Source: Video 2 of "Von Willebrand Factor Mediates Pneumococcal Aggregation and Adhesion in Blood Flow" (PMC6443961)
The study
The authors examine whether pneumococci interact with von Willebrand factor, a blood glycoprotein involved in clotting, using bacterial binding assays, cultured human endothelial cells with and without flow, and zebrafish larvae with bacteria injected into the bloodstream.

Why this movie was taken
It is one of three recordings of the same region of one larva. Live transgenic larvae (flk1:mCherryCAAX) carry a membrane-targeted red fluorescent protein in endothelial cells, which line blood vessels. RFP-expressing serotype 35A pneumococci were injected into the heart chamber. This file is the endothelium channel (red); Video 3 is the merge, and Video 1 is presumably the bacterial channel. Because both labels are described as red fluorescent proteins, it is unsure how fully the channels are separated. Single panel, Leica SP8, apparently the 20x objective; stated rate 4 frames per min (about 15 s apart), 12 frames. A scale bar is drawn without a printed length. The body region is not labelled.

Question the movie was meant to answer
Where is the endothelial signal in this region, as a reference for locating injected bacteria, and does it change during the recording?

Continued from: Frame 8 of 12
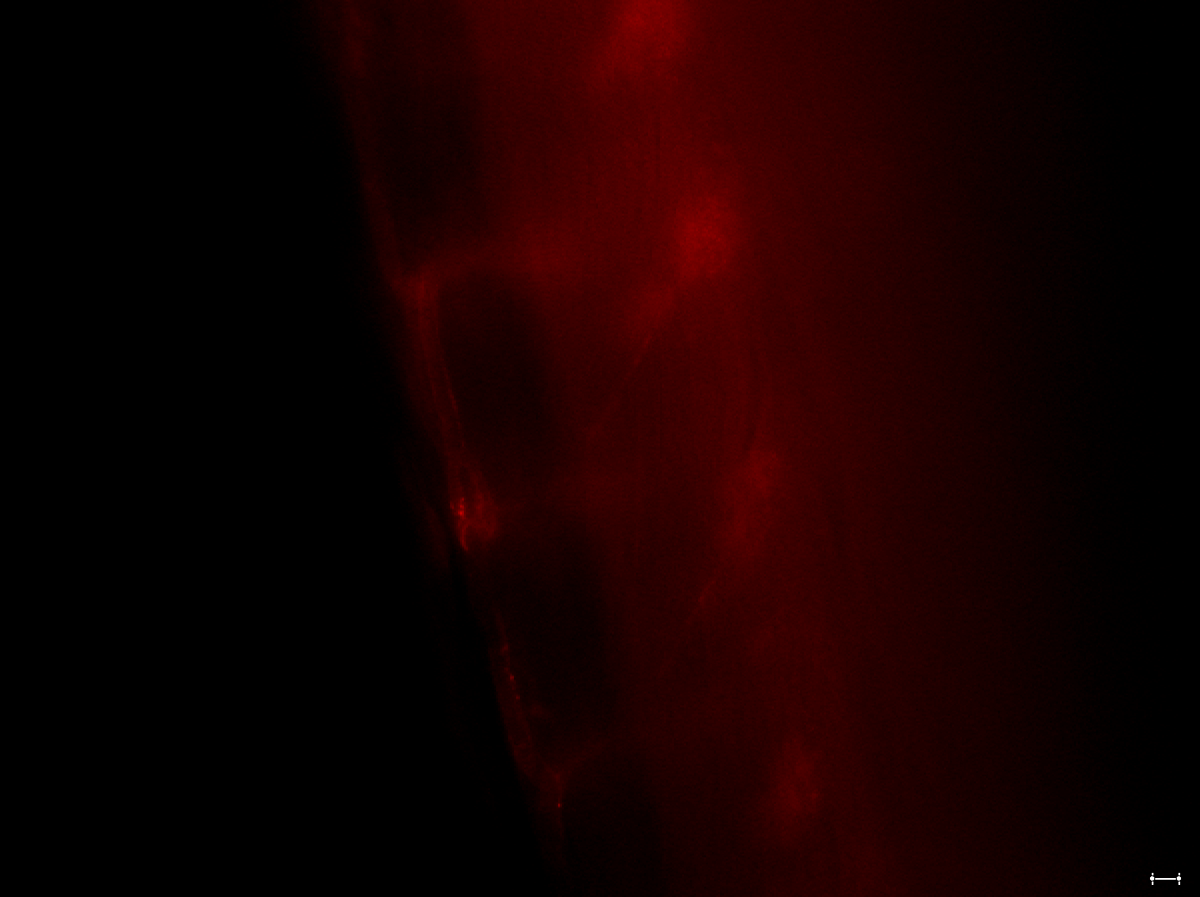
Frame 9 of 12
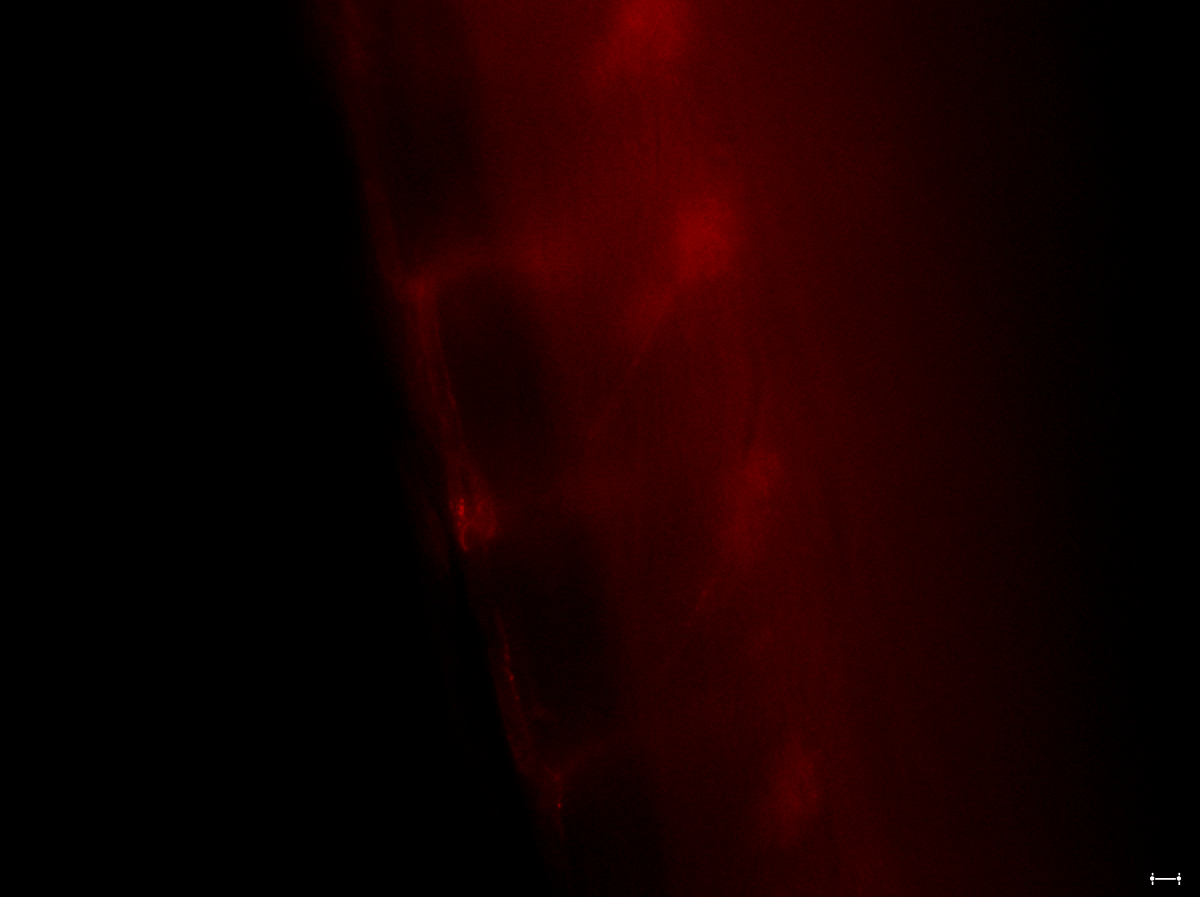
The endothelial tube is again essentially unchanged, and no large fluorescent body is visible in the marginal vessel for a fifth frame running. At the middle junction the fine inner edges of the rounded profile appear to meet the short curved wall segment below. That continuity favours a branch opening, although a lodged cell is not excluded.

Along the lower wall, the puncta begin to rearrange. The uppermost one has lost its old position, with a new spot about 3 to 4 µm closer to the brightest punctum, and a thin, nearly continuous line runs between them; the punctum beyond the brightest is fainter. The puncta of the junction below are steady, so something is moving within or along this piece of wall, either vesicles or folds in endothelial membrane or pneumococci lying on it. The middle-junction puncta look stepped, probably from slight tissue movement during scanning, so this need not mean that particles have divided or rearranged there.

The dim patch on the muscle side has crept about 1 µm further from the wall and keeps its brightness.

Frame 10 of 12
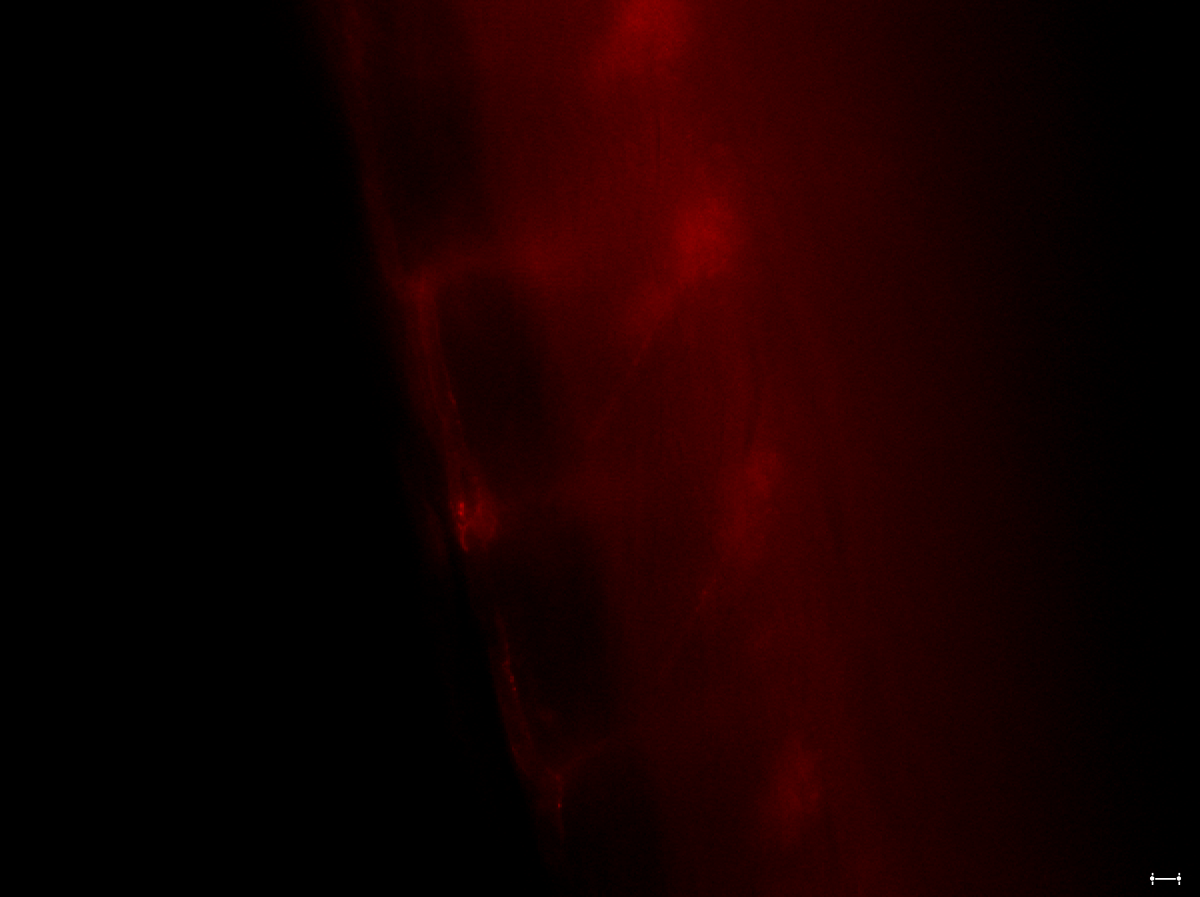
The endothelial tube keeps its form, and no large fluorescent body is visible in the marginal vessel for a sixth frame running, so there is still no sign of cargo building up on this wall.

At the middle junction the stepped puncta have drawn back into a compact cluster in the same place. Such quick reversal supports tissue movement during scanning over particles dividing or rearranging. The rounded profile has lost its fine inner edges but keeps a curved outline that runs into the short wall segment below, so membrane around a branch opening remains the better reading.

Along the lower wall, the rearrangement continues. The punctum that lay beyond the brightest one is gone from its place, and a new spot lies about 3 µm closer to it, while the spot on the other side has also moved nearer. Shifts from opposite sides cannot come from the whole tissue sliding one way. They suggest membrane folding or vesicle traffic in the endothelial cell, though small particles shifting on the wall would look alike. The dim patch on the muscle side has moved about 2 µm further away, with no loss of brightness.

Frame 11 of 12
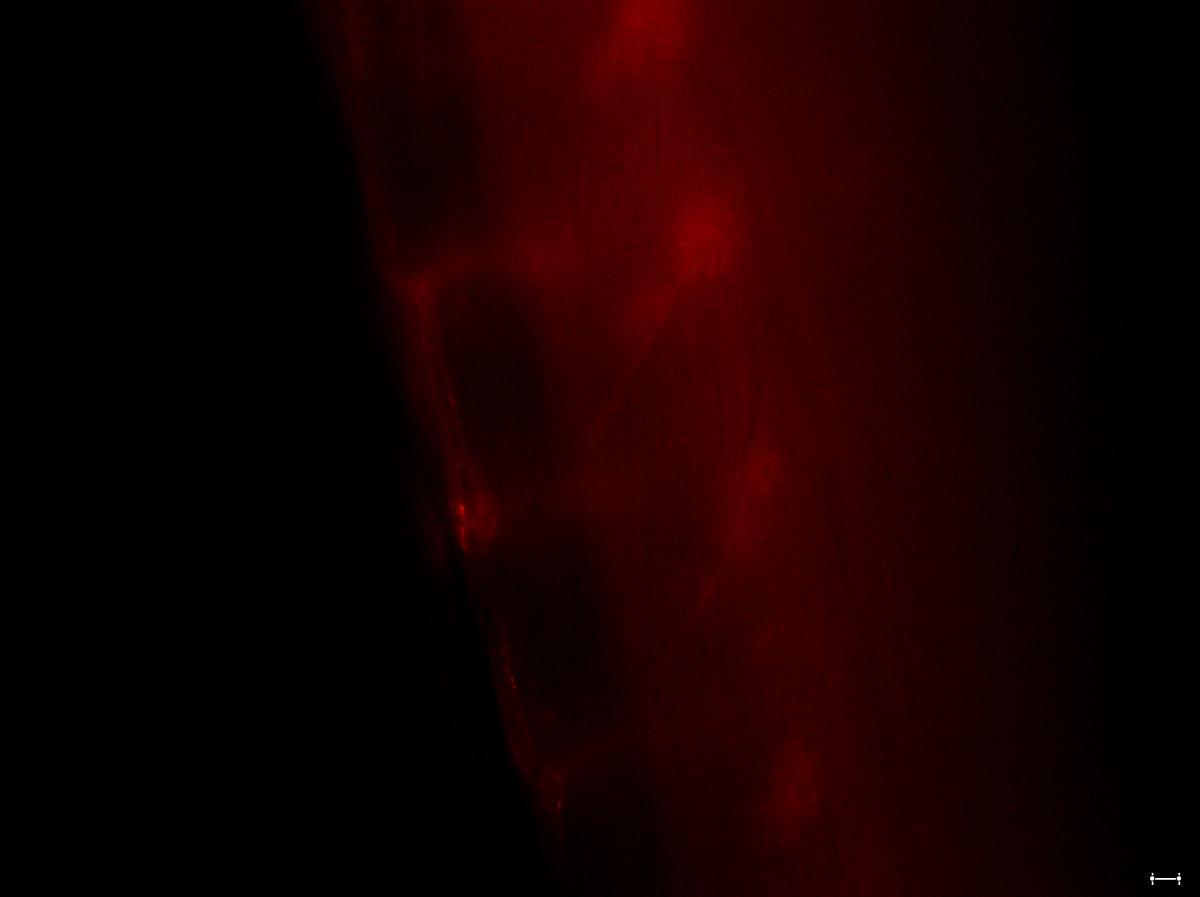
The endothelial tube again keeps its course and continuity, and no large fluorescent body is visible in the marginal vessel for a seventh frame running. Blood cells keep moving in the transmitted-light view, so about a minute and a half of flow has left no visible build-up on this wall.

At the middle junction, the puncta and the short wall segment below them now form one nearly straight, beaded line. That suggests that at least part of this signal is a single endothelial membrane cut edge-on, although a row of attached pneumococci could look alike. The rounded profile beside it has become a more evenly filled wedge, as membrane seen face-on would, but a lodged cell remains possible. Just above, the small membrane-bounded dark space is clear again, probably lumen or a gap between the joining vessels.

Along the lower wall, the two brightest puncta lie slightly closer together and the beading above them thins. The dim patch on the muscle side has almost stopped, about 8 µm from the wall and some 17 µm from where it stood when the middle-junction body was present. Its mean pace, near 10 µm per minute, could suit a crawling leukocyte, but a moving process is not excluded.

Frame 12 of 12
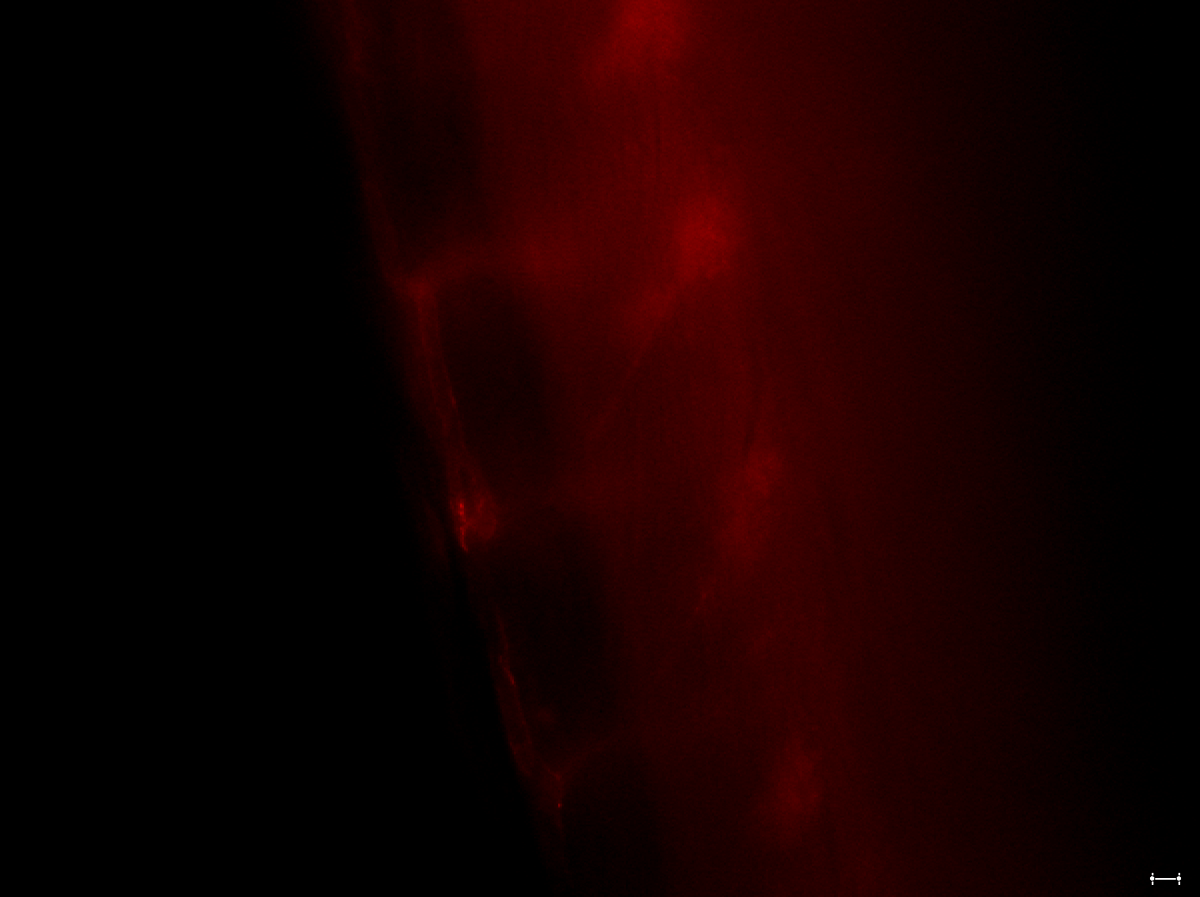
The endothelium ends the recording as it began, a continuous tube with no visible gap or retraction, and no large fluorescent body is visible in the marginal vessel for an eighth frame running. That quiet period spans just under two minutes, and the whole movie just under three.

Along the lower wall, the two brightest puncta have merged into a short, smooth streak within a thin line that follows the vessel. They had been drawing closer, so this completes the local rearrangement. Endothelial membrane folding, or cut edge-on, is a simple reading, but two neighbouring bacteria too close to resolve would also look like one streak. The middle-junction puncta look stepped again but keep their place above the wall segment, and the wedge beside them persists, still ambiguous. The dim patch on the muscle side stays about where it had slowed, away from the wall, with its brightness kept.

Three brief bodies early on and no visible build-up afterwards suggest passage rather than capture here. This channel alone cannot identify those bodies, exclude dim attached pneumococci or test von Willebrand factor's role.

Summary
Endothelial cells form the tubes that carry blood, and membrane-anchored mCherry outlines their walls. Here a vessel along the body margin, probably the dorsal longitudinal vessel of the trunk, keeps its course, paired walls and branch junctions from 0 to about 165 s. The companion transmitted-light recording shows blood cells moving through it and its side branches throughout. Three compact bright bodies appeared early, each in one frame only: at the upper junction (about 15 s), on the lower wall (about 30 s, roughly 11 by 4 µm by the muscle-striation scale) and at the middle junction (about 45 s). New mCherry would not accumulate and vanish that fast, so these were probably blood-borne, perhaps RFP pneumococci or blood cells carrying them. From about 60 s no comparable body was seen, and none had left a visible deposit.

Outside the lumen, a dim patch moved. It sat beside the brightest lower-wall punctum for the first 45 s, slid along the wall, then drew away on the muscle side and slowed, covering about 17 µm by 150 s. Puncta at the middle junction persisted. Those on the lower wall rearranged from about 120 s, closing up into a short streak at 165 s, while the junction below stayed fixed, so the change was local.

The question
The movie answers this partly. Endothelial signal follows the marginal vessel, its junctions and side branches in every frame; frames 7, 9 and 12 show the paired walls and the line along the lower wall well. Deeper vessels are too blurred to serve as a reference. The tube itself shows no lasting change: frames 1 and 12 match in course and continuity. The signal does change, briefly in frames 2 to 4, then through the moving patch and the rearranged lower-wall puncta, none of which can be securely assigned to endothelium. The other two recordings are a transmitted-light view and its merge with this same signal, so there is no separate bacterial channel and RFP bacteria would appear here with mCherry. This is a good map of the wall but not proof of what every bright spot is.

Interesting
Brief bodies (frames 2 to 4) each stayed less than about 30 s in a vessel with moving blood, which suggests passage or short pauses rather than firm capture. I am fairly sure they were transient, but unsure of their identity. In another zebrafish infection study pneumococci often clogged vessels by 24 h (PMC4992281), so a short, quiet recording does not exclude later capture. Faster imaging with spectrally distinct bacteria and a leukocyte reporter would show whether they are bacteria, carrier cells or endothelial fragments.

The dim patch beside the lower wall moves steadily (frames 4 to 11), at a mean of about 10 µm per minute, and keeps its brightness. I am confident it moves and ends outside the flowing lumen. It could be a leukocyte, perhaps one carrying bacteria, an endothelial process or other dim material; my confidence in any one is low. Longer z-stack imaging with a macrophage and neutrophil reporter would help.

The bright puncta could be folded membrane, vesicles or cell contacts, or attached pneumococci. My confidence is low to moderate for membrane. The lower-wall ones shift toward each other from opposite sides (frames 9 to 12), which tissue drift would not produce. An uninfected sibling, a junction marker and a z-stack would separate these, and staining for von Willebrand factor would test whether it lies there.

